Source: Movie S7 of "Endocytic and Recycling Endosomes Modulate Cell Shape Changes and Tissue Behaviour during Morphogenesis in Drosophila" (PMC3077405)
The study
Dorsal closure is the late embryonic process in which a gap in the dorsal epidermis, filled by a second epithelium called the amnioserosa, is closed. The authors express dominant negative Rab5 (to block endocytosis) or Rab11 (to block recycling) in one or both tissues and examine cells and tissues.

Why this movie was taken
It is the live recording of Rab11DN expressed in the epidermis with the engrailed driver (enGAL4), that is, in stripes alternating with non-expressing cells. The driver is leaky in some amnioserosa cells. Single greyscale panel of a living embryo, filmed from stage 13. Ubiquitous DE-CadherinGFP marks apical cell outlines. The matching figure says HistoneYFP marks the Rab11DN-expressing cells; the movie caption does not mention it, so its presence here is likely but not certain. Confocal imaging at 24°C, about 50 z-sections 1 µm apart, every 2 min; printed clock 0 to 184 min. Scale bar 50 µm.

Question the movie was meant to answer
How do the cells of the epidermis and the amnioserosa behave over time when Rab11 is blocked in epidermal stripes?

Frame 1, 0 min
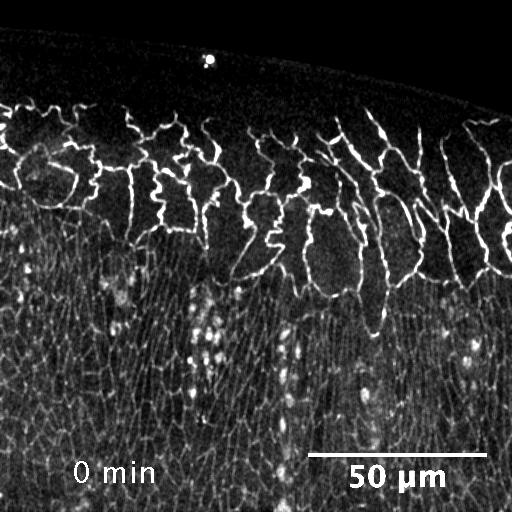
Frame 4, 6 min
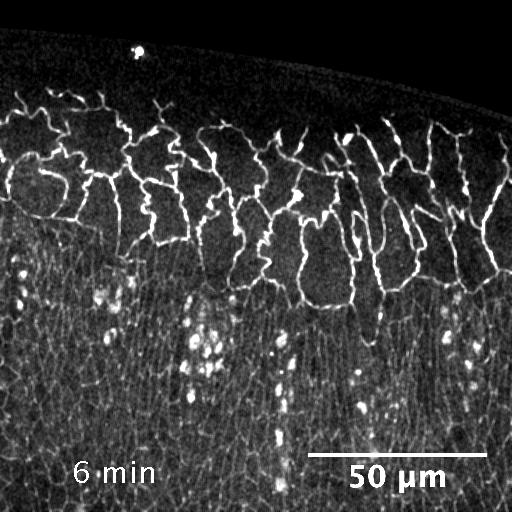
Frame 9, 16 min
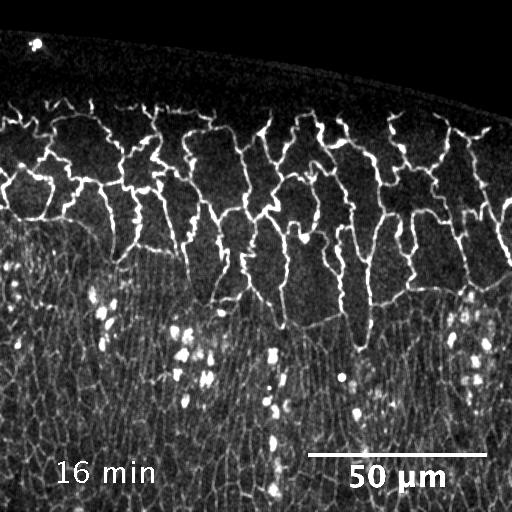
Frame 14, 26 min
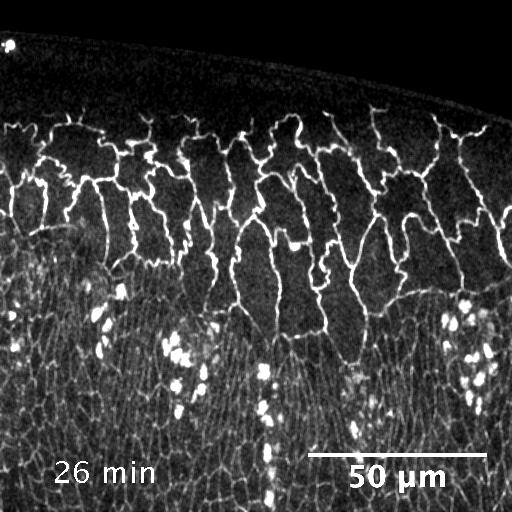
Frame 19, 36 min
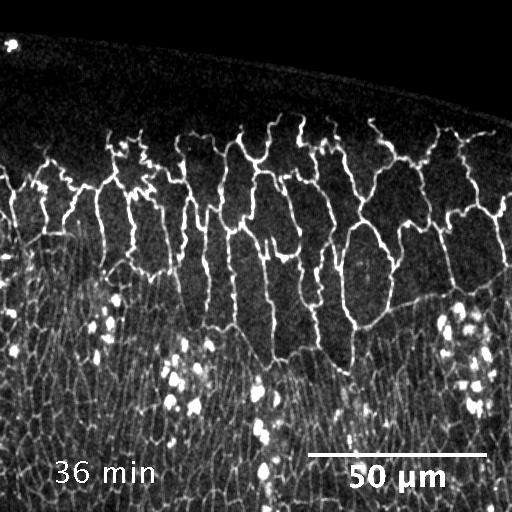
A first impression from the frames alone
No amnioserosa cell shows a marked nucleus, although these are the cells that later fail. Seen: large bright ovals are confined to epidermal bands while the amnioserosa is readable. The visible amnioserosa cells hold only small puncta. Background: the driver leaks into some amnioserosa cells. Inference: if HistoneYFP really reports Rab11DN, the puncta, stretching and collapse on this flank occur in cells with little or no detected expression. That would favour an indirect, mechanical effect from the epidermis. It also leaves the origin of the bright bodies later seen over the yolk open. Weak expression or nuclei outside the stack could hide the leak.

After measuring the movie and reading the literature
Covering cells that tear show no marked nuclei
In one fly embryo the marker for the recycling block is seen in skin stripes but in none of 162 views of the covering cells that later tear, which fits the authors' view that those cells are held back by the skin, although weak marker would have been missed and the cause was not tested.

What would settle the claim cannot be run here: single slices, tagged Rab11DN, leak-free embryos and a force measurement. The cause is therefore inferred.

The embryo blocks Rab11 in epidermal stripes, and the matching figure says a nuclear marker shows the domain. The first reader noted that the amnioserosa (AS), which later tears, shows no marked nucleus. In the readable AS this holds: 0 of 162 cell observations, in seven frames and with cells recurring, had an opened interior above 95 grey levels, while the epidermis gave 213 objects above 150 in the same frames.

The negative has limits. Artificial nuclei in the same cells were found 96% of the time at +60 grey levels, 86% at +40 and only 20% at +20. Detected epidermal nuclei are 91-95 above background at the median but reach down to 37-52, and larger AS nuclei would look dimmer. Three of 162 observations had a faint contrast above 30, one of them an undecided hazy patch. Another 55 bright objects lie on thick junctions or the edge and were judged only by eye. A bright body beyond the visible AS moves independently of it. The dorsal AS is dark. The finding therefore does not contradict the authors' statement that the driver leaks into some AS cells.

Is the effect indirect? The strongest support is the paper's own: embryos with Rab11DN in the AS alone close. I also tried membrane shape, because the paper reports straighter AS membranes with Rab11DN. Early outlines here are wavier (1.148, against 1.102 in AS>Rab11DN and 1.129 in lateral wild type; one frame pair p = 0.025). But the measure barely separates AS>Rab11DN from wild type in the same dorsal view (1.075-1.120), and the difference is gone by frame 34. This is weak support. Ubiquitous Rab11DN also gives AS expansion and holes, so a direct contribution stays possible.

Puncta in the AS rise from 1-6 per sampled frame to 33-44 from frame 33, before the sheet is lost. My counter also rose in late wild type, where few are visible by eye, and cadherin puncta in wild-type AS are published, so I claim no contrast between genotypes. I did not trace the bodies later seen over the yolk.

The conclusion is largely in the source paper: AS cells at the stripes elongate as if pulled back and the tissue is disrupted, and Figure 3F shows this embryo with unmarked AS. What is added is a counted negative with its detection limit. Figure S2, the cuticles, was not opened. Frames 83-93 repeat 72-82; the scored period is unaffected.

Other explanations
These overlap, so the figures do not sum to 100%.
1. Weak leak below detection, with Rab11DN acting directly in some AS cells. For: stated leak; 3 of 162 faint contrasts above 30; ubiquitous Rab11DN gives AS expansion, holes and detachment (Figure S1). Against: AS>Rab11DN alone closes; wavy early outlines, weakly. About 30% as a contributor, 10% as the main cause.
2. Leak confined to AS cells out of view. For: dorsal AS is dark; it reconciles this movie with Methods. Compatible with the best reading. About 35%.
3. AS nuclei outside the shown stack. Against: about 50 slices of 1 µm and yolk globules seen once the AS is gone. How slices were projected was not found in the passages read. About 10%.
4. General decline or light damage causing puncta and tearing; epidermal outlines also become beaded late. Not tested. About 15-20%.
5. HistoneYFP does not report Rab11DN cell by cell. The Figure 3 legend says it shows the expression domain; cell-by-cell co-expression is untested. About 10%.

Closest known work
Nearest: PMC3077405 (source, opened in passages and figures). Same embryo, same indirect mechanical conclusion, leak already stated. Left as new: only the count of AS nuclei with its detection limit, and the timing of AS puncta.
PMC2763285 (opened, passages): en-GAL4 Rab11DN fragments junctions only inside the expression domain in ectoderm; DE-cadherin puncta and tubules reported in wild-type AS. Differs: no en-GAL4 test of AS tearing in the passages read.
PMC9148979 (opened, passages): en-GAL4 RhoV14 stripes as a test of epidermal resistance to AS pulling. Different construct.
PMC6291457 (opened, passages): AS junction straightness, stretch and endocytosis. Not this genotype.
PMC3920512 (opened, passages): prd-GAL4 Rab11 RNAi or active Rab11, dorsal-open phenotype and integrin mislocalisation. Different driver and readout.

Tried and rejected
Small-disc opening flagged thick junctions, replaced by a larger disc with injected nuclei.
Puncta counter across movies: S6 0-2 per frame, S8 0-2, S5 1-14 with one value of 17.1 per 1000 µm2 from 5 objects in 8 cells, wild-type S4 5-39 (up to 12.8 per 1000 µm2) although a check shows no comparable free puncta by eye. S6 and S8 have coarser sampling. No genotype contrast is claimed.
First outline run took in epidermis; repeated with an AS limit, which then failed to separate AS>Rab11DN clearly from same-view wild type.
Bright dorsal body as a leaky nucleus of the visible AS: rejected by motion; its identity is unknown.

